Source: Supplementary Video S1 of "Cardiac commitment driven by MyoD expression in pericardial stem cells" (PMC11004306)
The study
The authors isolate adherent stromal cells from the pericardial tissue of adult male Wistar rats, either sham-operated or 5 days after myocardial infarction (60 min coronary occlusion, then reperfusion). They culture the cells and test whether they can take on a muscle or cardiac fate.

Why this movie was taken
It is part of the description of cultures after myogenic induction, in which 30% fetal calf serum is replaced by 3% fetal calf serum plus 5% horse serum for up to 2 weeks. The text links it to cells from infarcted rats; no label in the frames confirms this, and the day of culture is not given. It is a single-panel, greyscale transmitted-light view of live cells, with no fluorescent marker. Frame interval, playback speed and scale are not stated. Many of the 239 frames are repeats (about 65 distinct).

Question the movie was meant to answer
Do the cultured cells show any movement or change of shape during the recording and, if so, which cells, where, and with what pattern in time?

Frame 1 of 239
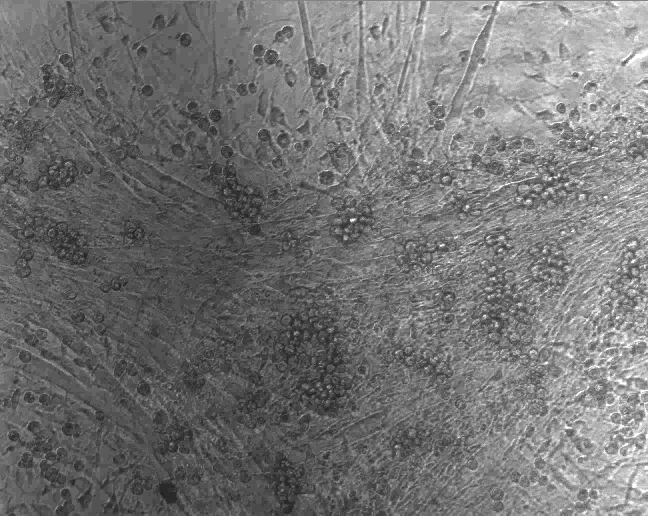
This culture of pericardial stromal cells has grown into a crowded, cooperative sheet, with spindle-shaped cells packed side by side in sweeping bundles that change direction from one region to the next. Such alignment is typical of confluent stromal cells, which orient through contact with neighbours and the matrix they pull on. Rounded cells sit singly or in grape-like clusters over the sheet; they may be loosely attached, proliferating, blood-derived or dying cells, and transmitted light cannot tell which. At the sparser margin, several long, smooth, thick straps run nearly straight into the dense layer. They look like myotubes, though without nuclear or sarcomere staining they could be bundled or stretched stromal cells.

The induction medium lowers growth-factor supply. In myoblasts, this favours cell-cycle exit, fusion and assembly of sarcomeres, after which calcium release can drive spontaneous twitches. The movie asks whether anything here moves, and how. Rapid, repeated shortening that relaxes each time would suggest working contractile machinery, whereas slow creeping would suggest migration. A contracting strap would also tug passive neighbours, so the source must be separated from cells merely carried along. This single frame shows organised, elongated cells, but cannot yet show whether any are contracting.

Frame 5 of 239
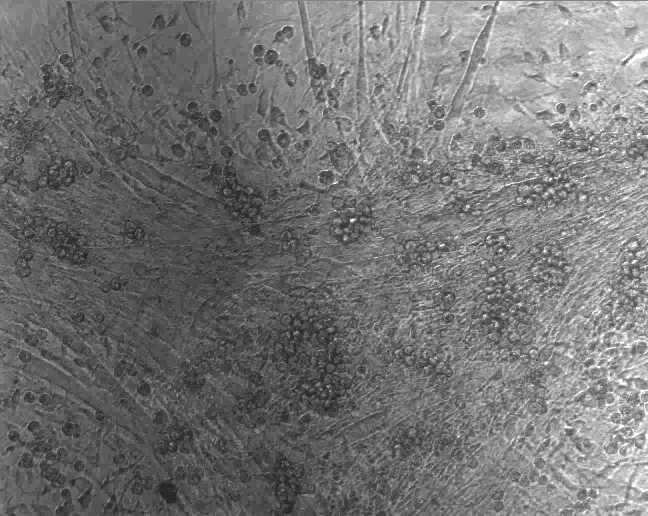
Cells in the dense sheet contract locally, because parts of the same tissue move toward each other instead of drifting together. In the bundle on the far side, which turns away from the sparse margin, the rounded cells at its outer end slide inward while the spindle cells at its other end slide up to meet them, each by roughly a tenth of a rounded cell's width. The stretch between them hardly moves, so this bundle has probably shortened along its length and carried the loosely attached rounded cells with it.

At the same time the bundle parallel to the sparse margin lengthens: its two ends, drawn together in the first frame, move apart. One thin strap at the margin bows slightly sideways, while the other straps, the thick strap-like cells of the opposite bundle and the large central cluster hold still. That rules out a shift of the dish and argues against a focus change.

Opposed movements within a few frames fit muscle-like cells shortening in one bundle and relaxing in the next. One step cannot separate such a twitch from a slower stromal pull; a quick return would.

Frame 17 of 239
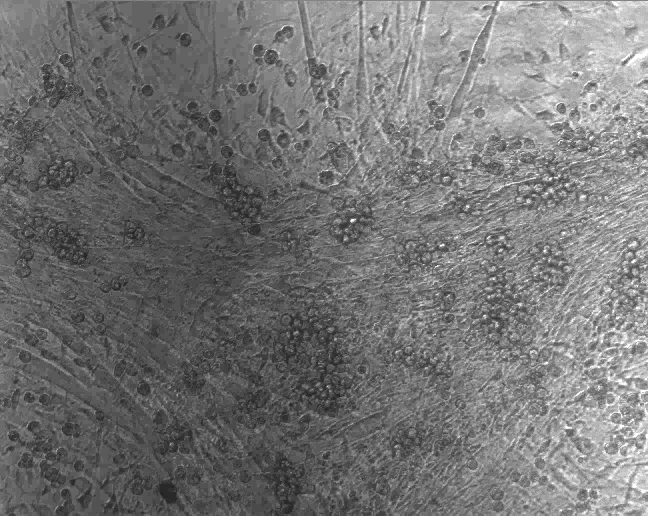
The far bundle relaxes. By the middle of this short interval its two ends have sprung back apart, and the thin strap at the sparse margin has straightened again. The sheet then holds that position, with rounded clusters, straps and the thick strap-like cells of the opposite bundle all at rest.

The quick, complete return makes the earlier convergence a twitch and not a slow stromal pull or migration: cells that crawl do not come back to the same place within a few frames. In muscle, calcium is pumped back into stores, the cross-bridges detach, and the stretched neighbours and matrix recoil, which would give this passive-looking return.

The quiet that follows tells us the contracting cells fire with pauses. New pictures arrive only every three or four frames, so a short twitch could still fall between two of them.

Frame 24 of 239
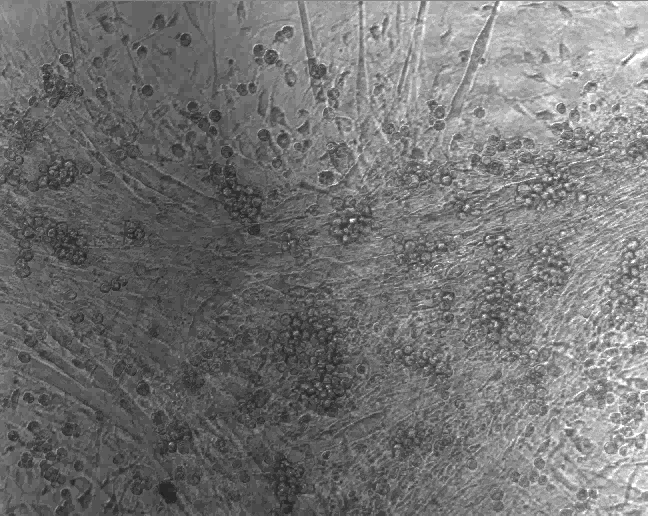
The culture now contracts plainly, and the clearest movers are the thick strap-like cells of the opposite bundle, which had been still until now. In the last frame of the interval they snap sideways toward the inside of their curve, by about a fifth of a rounded cell's width, together with the rounded cells lying on them. A curved strap fixed at its ends would move this way when it shortens and straightens. Single cells on the nearby bare area stay put, so the dish has not moved.

The dense sheet between is drawn toward the straps as well, including the large central cluster and the rounded clusters on the oblique bundles. Movement fades along the straps and picks up again in mid-sheet, so other cells there probably contract at the same moment.

Just before this, the bundle parallel to the sparse margin shortens by itself, its two ends approaching each other. At least two groups of muscle-like cells are therefore active, and they are not strictly simultaneous.

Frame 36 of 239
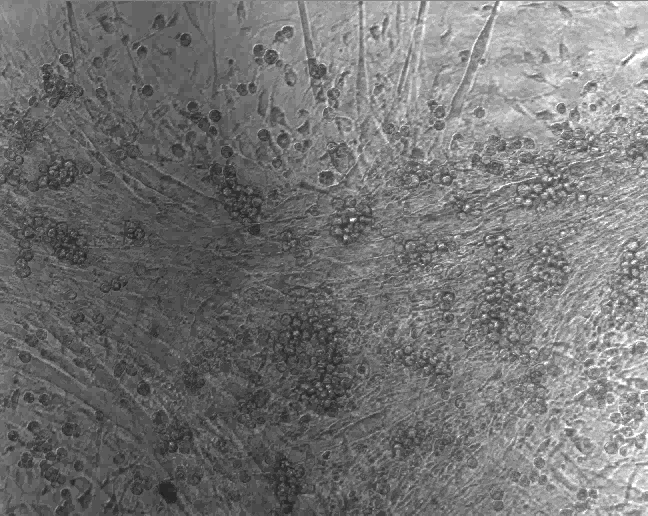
The straps relax and then a second, differently shared contraction follows. The thick strap-like cells and the sheet drawn toward them spring back to their resting places early in the interval, which completes a contraction and relaxation. Everything is then still until the last frame, when the straps move again along the same path, though less far than before.

This time the far bundle takes part, which it did not do at the last strap twitch: its two ends converge, as they had at the start of the movie, and the middle rounded clusters on the oblique bundles are carried along. The smaller strap movement may be a beat caught part-way, since pictures are few, or a weaker one.

The same places moving in the same directions after a rest is what repeated firing of muscle-like cells predicts. The changing combination suggests that the straps and the far bundle are separate contractile groups which sometimes fire close together.

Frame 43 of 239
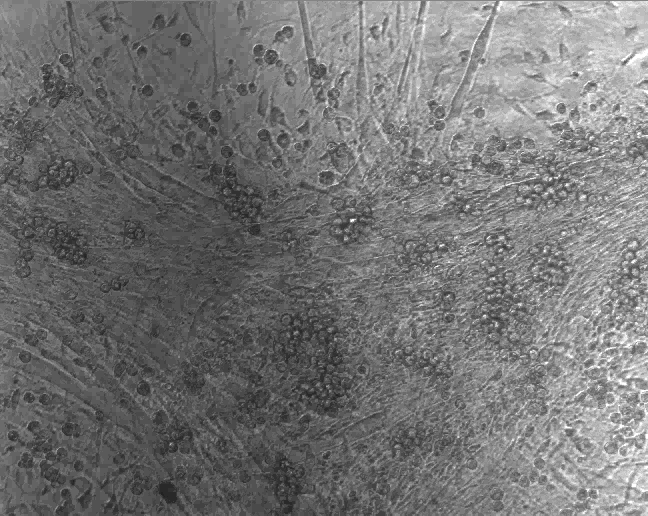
One group relaxes as another contracts. The thick strap-like cells and the far bundle have returned to rest, but midway through the interval the bundle parallel to the sparse margin shortens: the rounded cells near its inner end, below the small bright cluster, move outward along it, while the cells near its far end move inward to meet them. By the last frame both ends have gone back.

This is the same convergence seen shortly before the first strap twitch, so this bundle has its own contractile cells. The thick straps do not join in, showing that a pull here is not passed across the whole sheet. Compliant stromal cells and matrix probably absorb it, and there is no sign that an electrical signal spreads everywhere.

The straps at the sparse margin hold still, and no cell advances steadily, so migration does not explain these movements.

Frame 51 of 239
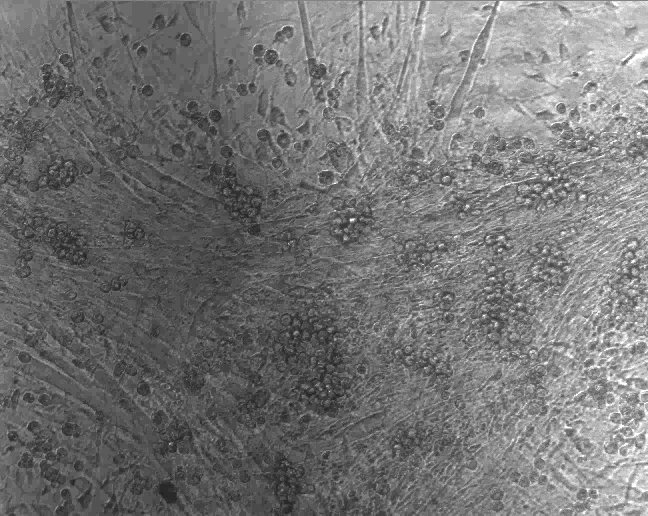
The thick strap-like cells of the opposite bundle contract again. After a still picture midway, they snap toward the inside of their curve in the last frame, along the same line and almost as far as in their first strong twitch, and the middle of the sheet moves toward them. Three strap contractions have now been seen, 12 and then 15 frames apart, so a rhythm is beginning to appear.

The thin strap at the sparse margin, still since the start, bows sideways in the same picture, and the cells where it enters the sheet shift with it. It did not move with the two earlier strap beats, so the coincidence may be chance.

The far bundle stays relaxed. It joined the weaker second strap beat but not the first or this one, so it does not follow the straps one for one. Separate groups with partial coupling, or separate pacemakers, would both fit.

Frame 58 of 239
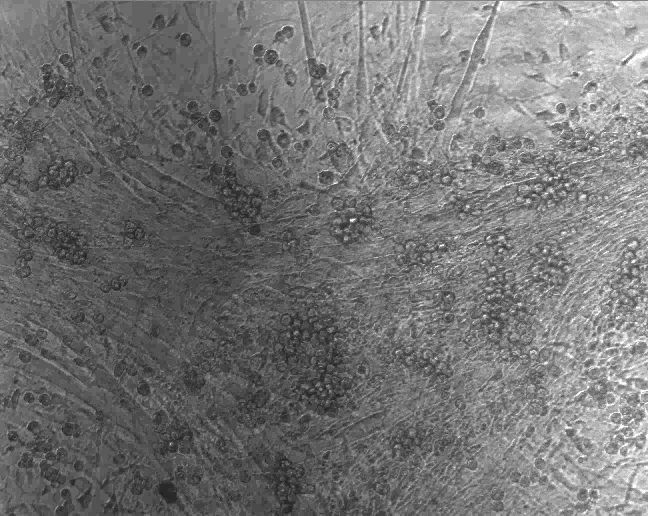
The thick straps relax, and two weaker contractions follow elsewhere. First the bundle parallel to the sparse margin shortens, its ends approaching each other, just after the strap beat, as happened once before. It then lets go. In the last frame the thin strap at the sparse margin bows sideways again, this time while the thick straps and the middle of the sheet are at rest.

That second bow shows that the thin strap does not need the thick ones to move it. Either it contracts itself, or muscle-like cells where it enters the sheet pull on it; the cells at that entry do shift with it. A patch of cells at the outer edge of the far bundle also moves a little, in the direction opposite to that of its shortening.

The sheet therefore holds several small contractile sites which fire at different times, each displacing mainly its own surroundings.

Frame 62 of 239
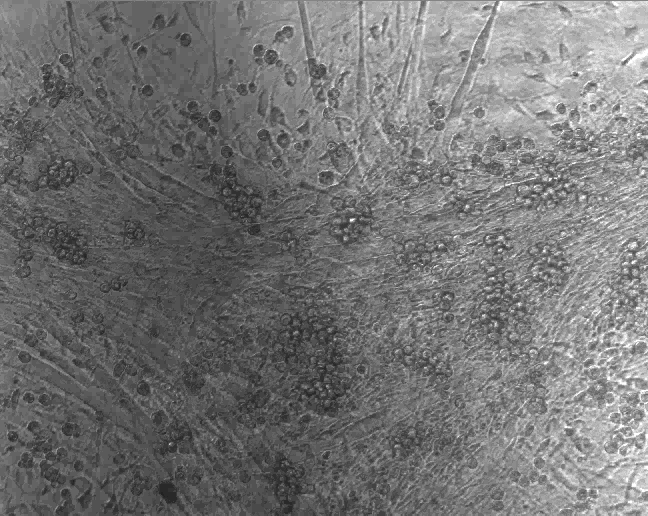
Several contractile groups fire together, giving the broadest contraction so far. The thick strap-like cells of the opposite bundle snap toward the inside of their curve, the two ends of the far bundle converge strongly, and the sheet between, with the large central cluster and the middle rounded clusters, is drawn toward the straps. The thin strap at the sparse margin has relaxed and takes no part.

The thick straps have now been caught contracting four times, 12, 15 and 11 frames apart. Spacing this even suggests a pacemaker, with spontaneous calcium release or membrane depolarisation recurring at a set rate. The far bundle has been seen shortening three times, about 31 and then 26 frames apart, so it may be joining only some of the strap beats.

Rounded cells are carried both ways at these sites without changing their arrangement, so they are most simply passengers on contracting cells below.

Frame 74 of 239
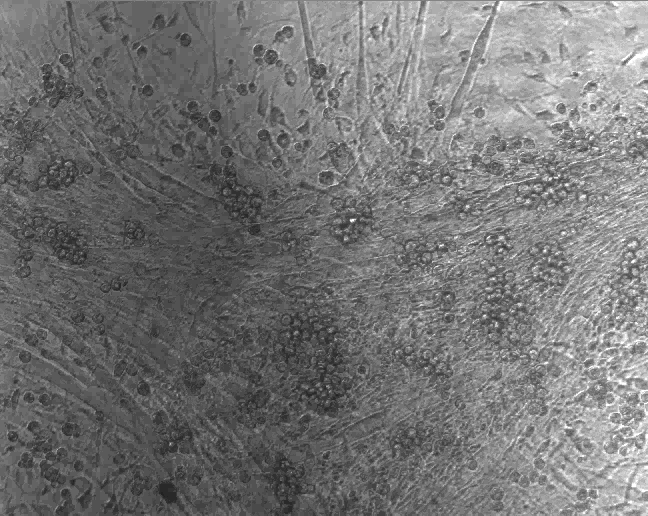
The whole sheet relaxes and rests. The thick strap-like cells, the far bundle and the clusters between them have already returned to their places in the first new picture, and nothing moves again in this interval. The thin strap at the sparse margin is straight and still.

The return is complete at every site, with no remaining offset, as expected when cross-bridges detach and stretched stromal neighbours and matrix recoil. It also shows that the contraction did not tear cells loose or make the layer creep.

The pause is roughly as long as the earlier gaps between strap beats, so it fits diastole-like rest between activations and does not mean that the cells have stopped. Crisper outlines on some rounded cells change without any displacement, so they add nothing to the contractile reading.

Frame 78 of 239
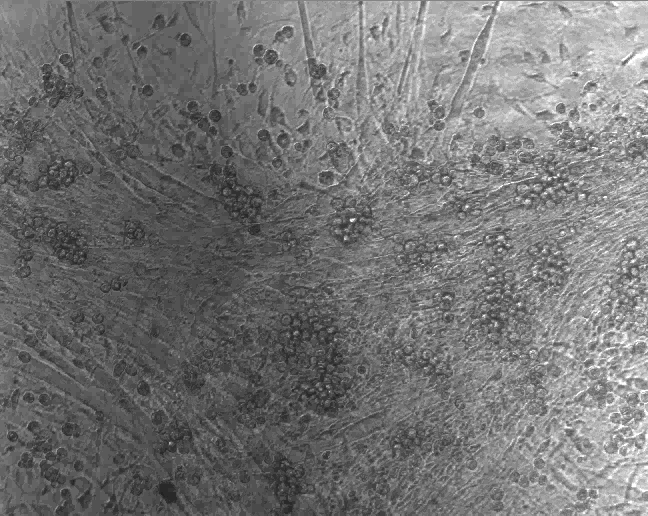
The thick strap-like cells contract again at the end of the interval, 16 frames after the last beat, moving along their usual path by about a sixth of a rounded cell's width at the strongest point. The middle of the sheet follows them.

The partner is different this time. The bundle parallel to the sparse margin moves inward along most of its outer part, carrying the far cluster, the bright cell edge beside it and the neighbouring rounded cluster in one direction. Cells and edges travel together, so they are being pulled by the layer and not merely changing in contrast. The far bundle does not shorten.

The straps thus beat with varying company. If all the groups were fully coupled, as in mature heart muscle joined by gap junctions, they should fire together every time. Weaker or intermittent coupling between islands of muscle-like cells is more likely.

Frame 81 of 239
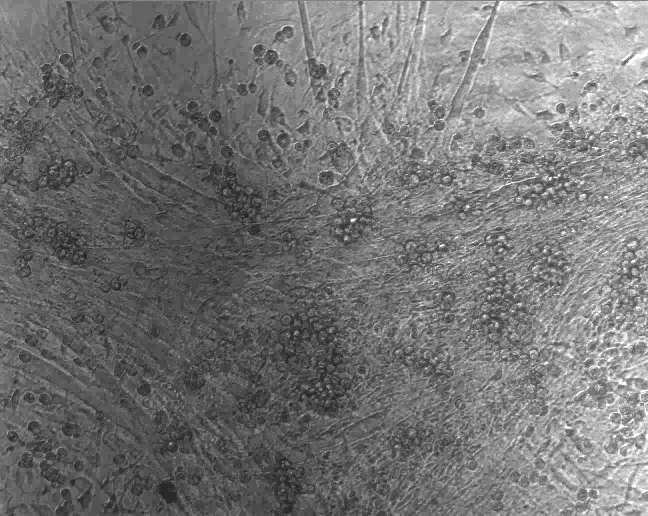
The contraction is over. The thick strap-like cells and the middle of the sheet are back at their resting places in this next picture, and the far cluster and the bright cell edge beside it have moved back out with the bundle beneath them. Only the far end of the bundle parallel to the sparse margin, and the rounded cells near its inner end, remain slightly drawn together, so that bundle probably relaxes a little later or is still weakly active.

This return answers the inward pull just before it: the edge went in with its neighbours and came back with them, as attached cells should when contractile cells below relax. Sustained stromal tension would have kept the edge where it was.

Relaxation is complete at the straps within one new picture, about three frames, so their contraction is brief compared with the gap between beats.

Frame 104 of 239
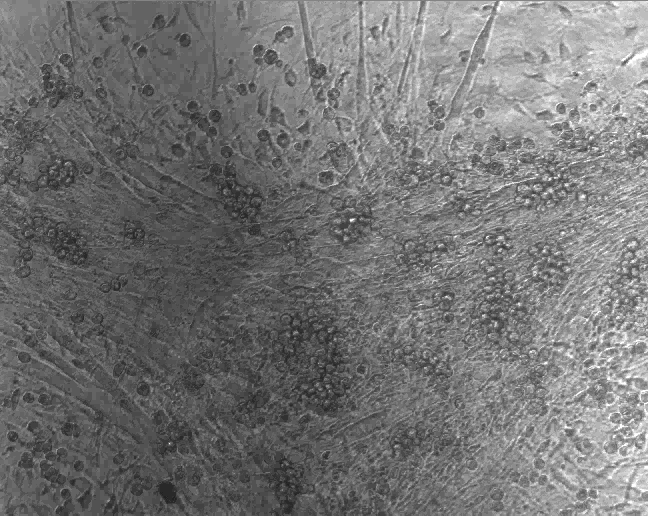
The far bundle and the thick straps now contract separately. Early in this stretch, after a quiet spell, the two ends of the far bundle converge and spring back while the thick strap-like cells of the opposite bundle stay at rest. That twitch cannot be the sheet passively following the straps, so the far bundle has a contractile source of its own.

Much later, in the last frame, the straps make one of their strongest movements yet, toward the inside of their curve, and draw the middle of the sheet and its clusters with them. The far bundle does not join. This beat comes 26 frames after the last one seen, about twice the usual gap; a beat in between was either skipped or fell between two pictures. The thin strap at the sparse margin bows weakly just before.

The two sources fire in either order and alone, which suggests separate pacemakers with at most loose coupling.

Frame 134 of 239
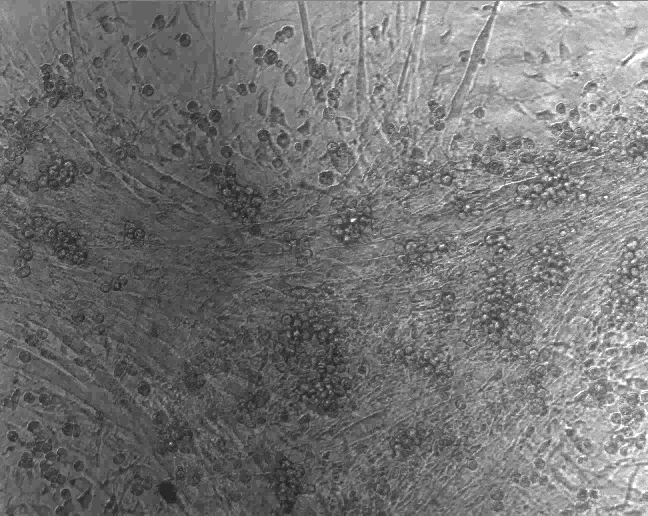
The contractile groups keep firing through this stretch in changing combinations. After the last strap beat relaxes, the thin strap at the sparse margin bows by itself. The thick strap-like cells, the middle of the sheet and the far bundle then move together but weakly, perhaps because the picture caught that beat part-way. After a rest the thick straps contract strongly again, with the middle of the sheet but without the far bundle, and relax.

The two caught beats of the thick straps come 11 and 15 frames after the preceding ones, so the earlier spacing has resumed. The far bundle's twitch came 26 frames after its previous one, again near two strap intervals.

In the last frame the straps are already at rest but the bundle parallel to the sparse margin has shortened, its ends drawn together. Tension across the layer is therefore not simply balanced: it is released and renewed at different places from one moment to the next.

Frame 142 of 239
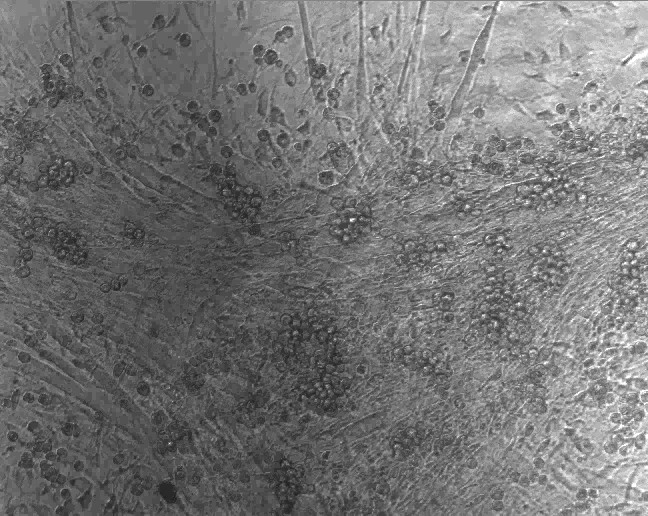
The sheet makes its widest contraction so far. For the first part of the interval the bundle parallel to the sparse margin stays shortened through a second new picture, so its contractions can last longer than a strap twitch. In the last frame it gives way, and the thick strap-like cells, the middle of the sheet and the far bundle all contract at once. The large central cluster and the middle clusters are drawn toward the thick straps, and the far bundle's ends converge.

Rounded cells change their highlights in the same step, and now there is displacement to go with it: whole clusters travel together. Tilting on a deforming layer could add to the changed highlights. The straps and single cells at the sparse margin hold still, so the field itself has not moved.

The groups coincide here, as they did once before at similar strength. Chance overlap of two rhythms, or occasional spread of excitation between the islands, would both fit.

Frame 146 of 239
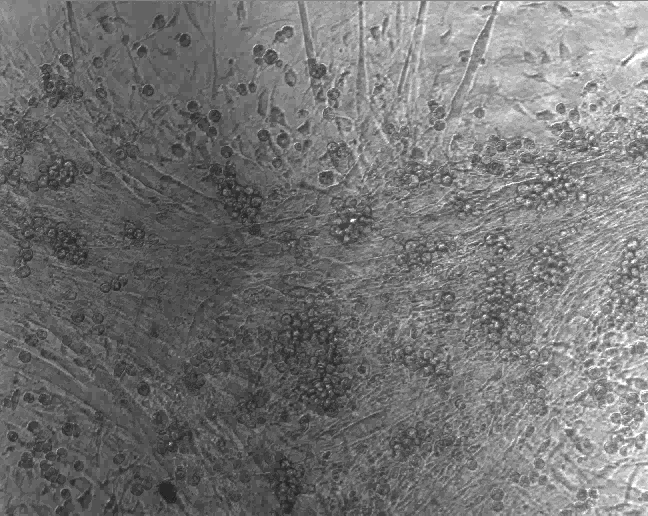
The sheet relaxes everywhere at once. The thick strap-like cells, the far bundle, the large central cluster and the middle clusters have all gone back to their resting positions in this next picture, and the bright cell edge beside the far cluster has regained its definition. The straps at the sparse margin are still.

Clusters travelled with the layer and have now come back with it, which is the contraction and relaxation expected of muscle-like cells pulling on attached neighbours. The edge's return to its former look fits the layer settling, although contrast alone would not have shown this.

Recovery within about four frames, from the broadest contraction, means the stretched stroma and matrix store elastic energy and give it back. No site keeps a residual shift, so the beating leaves the tissue's resting shape unchanged.

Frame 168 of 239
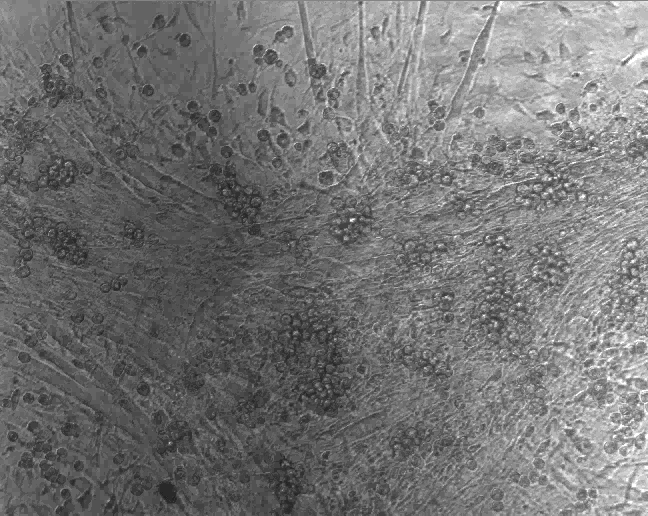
The straps keep beating, and for once the thick ones beat without the sheet. First the thin strap at the sparse margin bows sideways by itself and straightens. The thick strap-like cells then contract at moderate strength while the middle of the sheet and its clusters do not move at all; the thin strap bows weakly in the same picture. In the last frame the thick straps contract strongly and the middle of the sheet moves with them as usual, but the far bundle stays relaxed.

The beat without the sheet is informative. If the straps simply dragged the middle of the sheet, even a moderate beat should move it a little. Its stillness suggests that the mid-sheet cells are a contractile group of their own, which usually fires with the straps but here failed to follow, fired later, or was missed between pictures.

The two beats came 15 and 11 frames after the ones before, so the strap rhythm holds. The fading of the bright edge is not needed to recognise them.

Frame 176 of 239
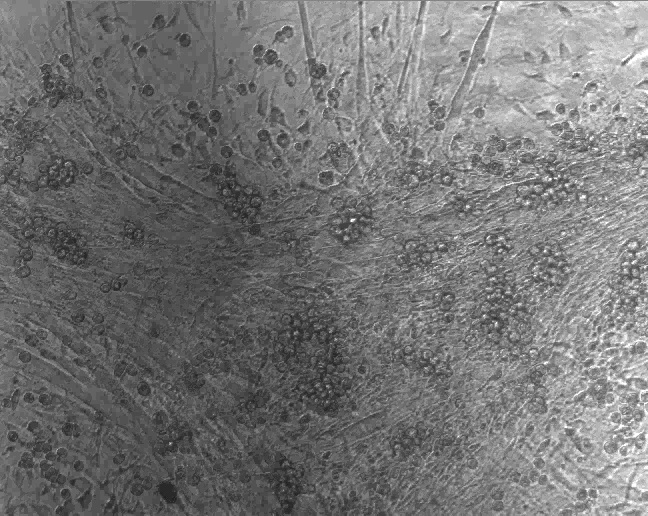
The far bundle contracts alone. Early in the interval the thick strap-like cells and the middle of the sheet return to rest after their last beat, with the thin strap at the sparse margin bowed only slightly. In the last frame the two ends of the far bundle converge by about a tenth of a rounded cell's width, carrying the rounded cells that lie on them, while the thick straps and the central clusters do not move.

This is the second time since the strap beats began that the far bundle has been caught firing without the thick straps, so it is a separate contractile site and not a passive follower. It comes 34 frames after its last twitch, later than its earlier spacing of about 26, and falls between strap beats. Its rhythm is therefore less steady than that of the straps, or a twitch was missed between pictures.

Local movement with still neighbours on either side shows how quickly the compliant sheet absorbs a pull.

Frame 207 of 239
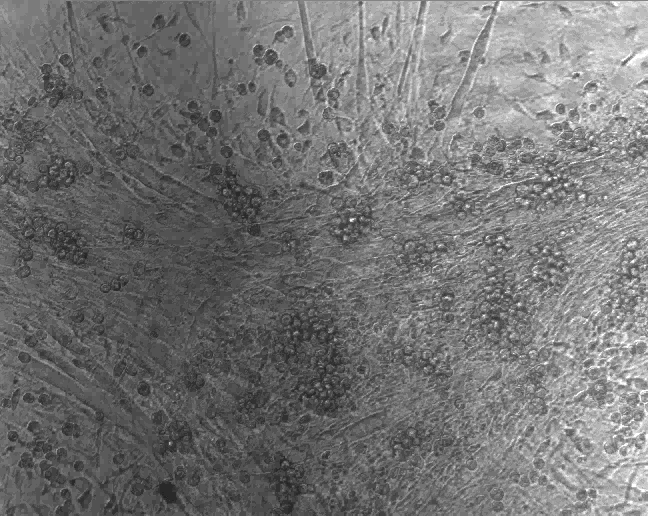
The sheet keeps contracting through this long stretch, with each group at its own times. The bundle parallel to the sparse margin shortens over two successive pictures, and in the second the thick strap-like cells beat with it. The outer end of the far bundle then moves inward again, with little movement at its other end. Next comes a strong joint contraction of thick straps, middle of the sheet and far bundle, followed by full relaxation. In the last frame the thick straps and the middle of the sheet contract once more, without the far bundle.

The three strap beats follow one another at 16, 11 and 12 frames, close to the spacing seen since they began. Regular beating without any stimulus in view points to spontaneous pacemaking; cardiac-like cells and immature skeletal myotubes can both do this, so the rhythm does not tell us which they are.

The thin strap at the sparse margin stays quiet here. Rounded clusters travel with the layer and return, keeping their arrangement.

